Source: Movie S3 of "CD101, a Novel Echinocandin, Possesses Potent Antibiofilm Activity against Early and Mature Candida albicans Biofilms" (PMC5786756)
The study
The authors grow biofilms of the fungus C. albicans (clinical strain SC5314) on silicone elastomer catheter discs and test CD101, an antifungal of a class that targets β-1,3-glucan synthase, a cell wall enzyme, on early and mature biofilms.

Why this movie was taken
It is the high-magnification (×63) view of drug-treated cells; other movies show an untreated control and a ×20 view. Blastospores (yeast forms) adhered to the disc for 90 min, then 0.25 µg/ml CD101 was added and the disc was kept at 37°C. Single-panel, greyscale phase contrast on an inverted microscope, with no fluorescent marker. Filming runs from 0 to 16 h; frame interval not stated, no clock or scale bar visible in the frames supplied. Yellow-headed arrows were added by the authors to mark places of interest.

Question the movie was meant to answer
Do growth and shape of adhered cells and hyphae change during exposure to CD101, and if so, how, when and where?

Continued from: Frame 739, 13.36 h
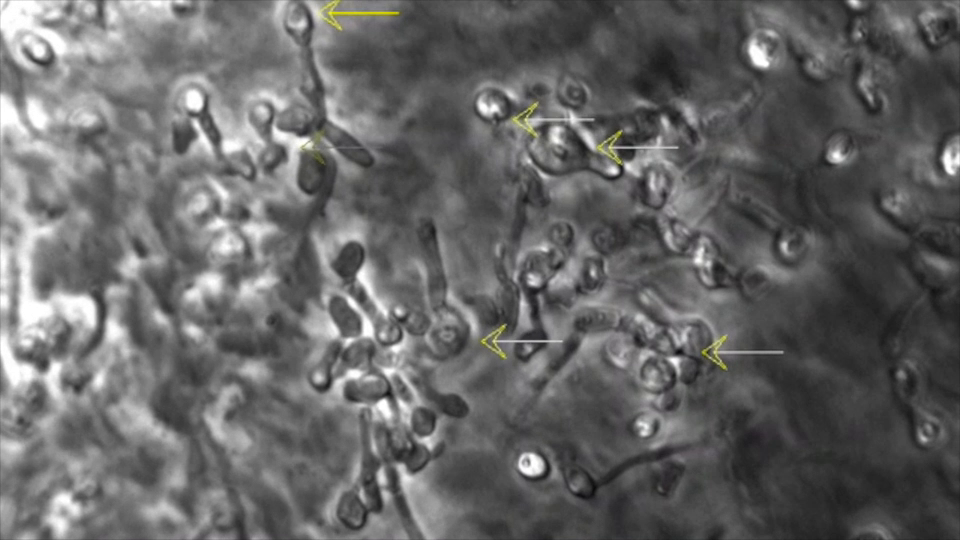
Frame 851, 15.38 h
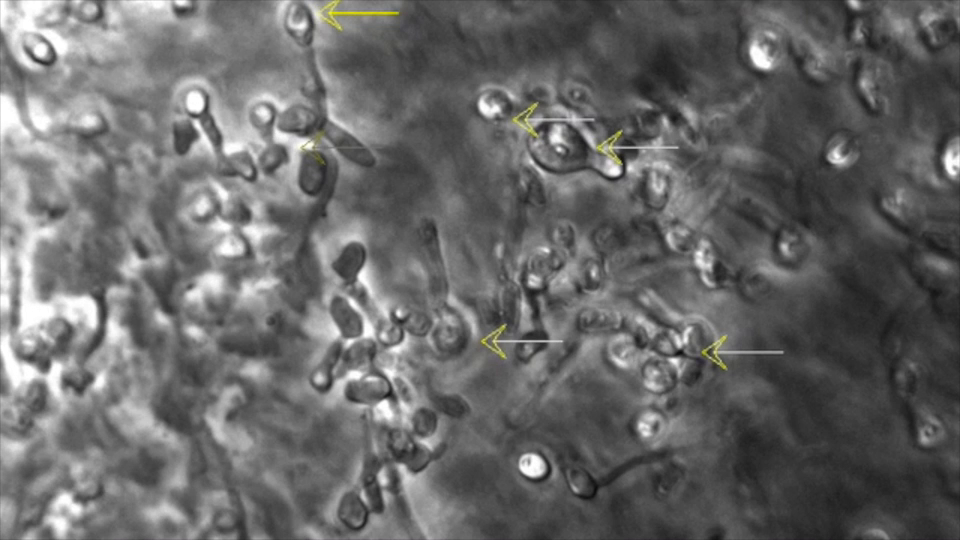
The Candida population has settled into an end state: over these two hours no in-focus hypha clearly elongates, no new cell balloons or ruptures, and neither failed tip resprouts. The only widespread change is a late shift of focal plane, which makes left-hand cells seem to emerge and some tubes below the central cluster seem to fade.

The cell that failed beside the third arrow does not reinflate. A fairly smooth, dark outline still surrounds a bright, granular centre, with its stalk attached, so the burst cell persists as a wall shell around condensed contents. That is what would be expected if turgor is lost but chitin and older glucan persist.

The swollen tube base at the lower central arrow still holds its shape. Whether that reflects reduced turgor, a reinforced wall or a dead shell cannot be told without a viability marker. The lasting absence of regrowth is consistent with continued inhibition by CD101, but does not prove that every intact-looking cell is dead.

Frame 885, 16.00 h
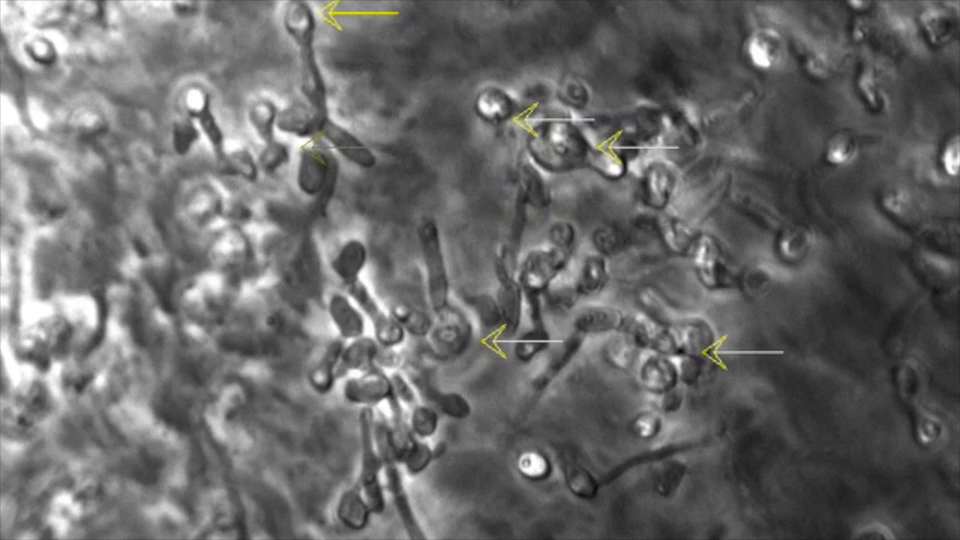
The Candida population does not measurably change over the last 37 minutes: no in-focus hypha extends, nothing new balloons or ruptures, and the failed tips do not resprout. The germling near the bottom seems to gain tube length by 15.58 h, loses it by 15.69 h and regains it at 16.00 h, together with tubes below the central cluster, so this is alternating focus rather than growth. The collapsed cell beside the third arrow likewise shifts between a crisp shell and a granular body.

Over the whole movie, the cells stalled early, some tips and cell bodies swelled, and they failed singly or in small groups, the first two within half an hour, most within about five hours, and one near 12.1 h with string-like contents at its broken flank. That order mostly fits turgor acting on wall deprived of new β-1,3-glucan, while older wall kept many tubes narrow. The study's untreated control, in which tubes lengthen within the first hour and form a dense mesh in the following hours, makes drug-induced arrest the likely reading. Without a viability marker these frames cannot show that intact-looking cells are dead.

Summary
Candida albicans cells enlarge when turgor stretches wall that is still being built. Glucan synthase normally reinforces this wall with β-1,3-glucan, and CD101 blocks that enzyme. The cells began as budding yeasts and germ tubes, and showed no clear extension over the first 0.6 h. Two cells in one cluster collapsed by 0.33 and 0.47 h. Between 0.6 and 1.0 h a long hypha turned granular and a second tube lost its smooth outline. From about 1.5 h tips, cell bodies and a tube base ballooned while adjoining tubes stayed narrow. Two swollen tips then collapsed abruptly, near 3.2 and 3.3 h, and several further cells shrank between 3.4 and 3.75 h. Most of the population was static after about 5.4 h, but one large sphere kept swelling slowly and burst between 11.98 and 12.16 h, with string-like material along its broken flank. Failed tips did not resprout by 16 h. Probably, turgor overwhelmed glucan-poor wall while older wall held. Focus shifts and overlapping cells limit these readings, especially for hyphae at other depths.

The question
Largely answered. Shape clearly changes: tips, a tube base and cell bodies swell, and several collapse singly or in small groups. Growth appears arrested from the start, since no in-focus hypha clearly extends over 16 h, whereas tubes in the study's untreated control lengthen within an hour and form a dense mesh in the following hours. The 1.56 h frame shows widened tips and a granular hypha; 5.43 h shows compact failed tips, the swollen base and an enlarged cell beside the third arrow. At 11.26 h that cell is broader still; by 13.36 h it is a shell around condensed contents. This fits echinocandin action, but the frames include no viability marker or view of drug addition, and the earliest collapses could reflect damage before treatment.

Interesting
1. A tube base swelled by 2.93 h and kept its rounded shape to 16 h, whereas similar bulges collapsed. Reduced turgor, compensatory chitin or a dead shell could explain it. I am confident of the persistence, not the cause. Calcofluor white with propidium iodide, plus chitin synthase mutants, would help separate these.

2. Collapse times ranged from about 0.3 to 12.1 h among cells in one field, and hyphae in caspofungin were reported to begin lysing only after about 4 h (PMC12884456). Wall age, cell-cycle stage or local drug exposure may set the time to failure. The spread is fairly certain; its cause is a guess. Pulse-labelling old wall and tracking single cells in microfluidic flow, with osmotic support such as sorbitol, would test wall age and turgor.

3. Neighbouring compartments had different fates: narrow, dark stalks remained beside collapsed tips, and one tube collapsed before its own base ballooned. Septa may seal off damaged compartments, or stalks may simply keep stiff older wall after death. The shape is clear; survival is unknown. A cytoplasmic GFP strain with septum and viability stains, followed by drug washout, would show whether stalks stay alive and regrow.

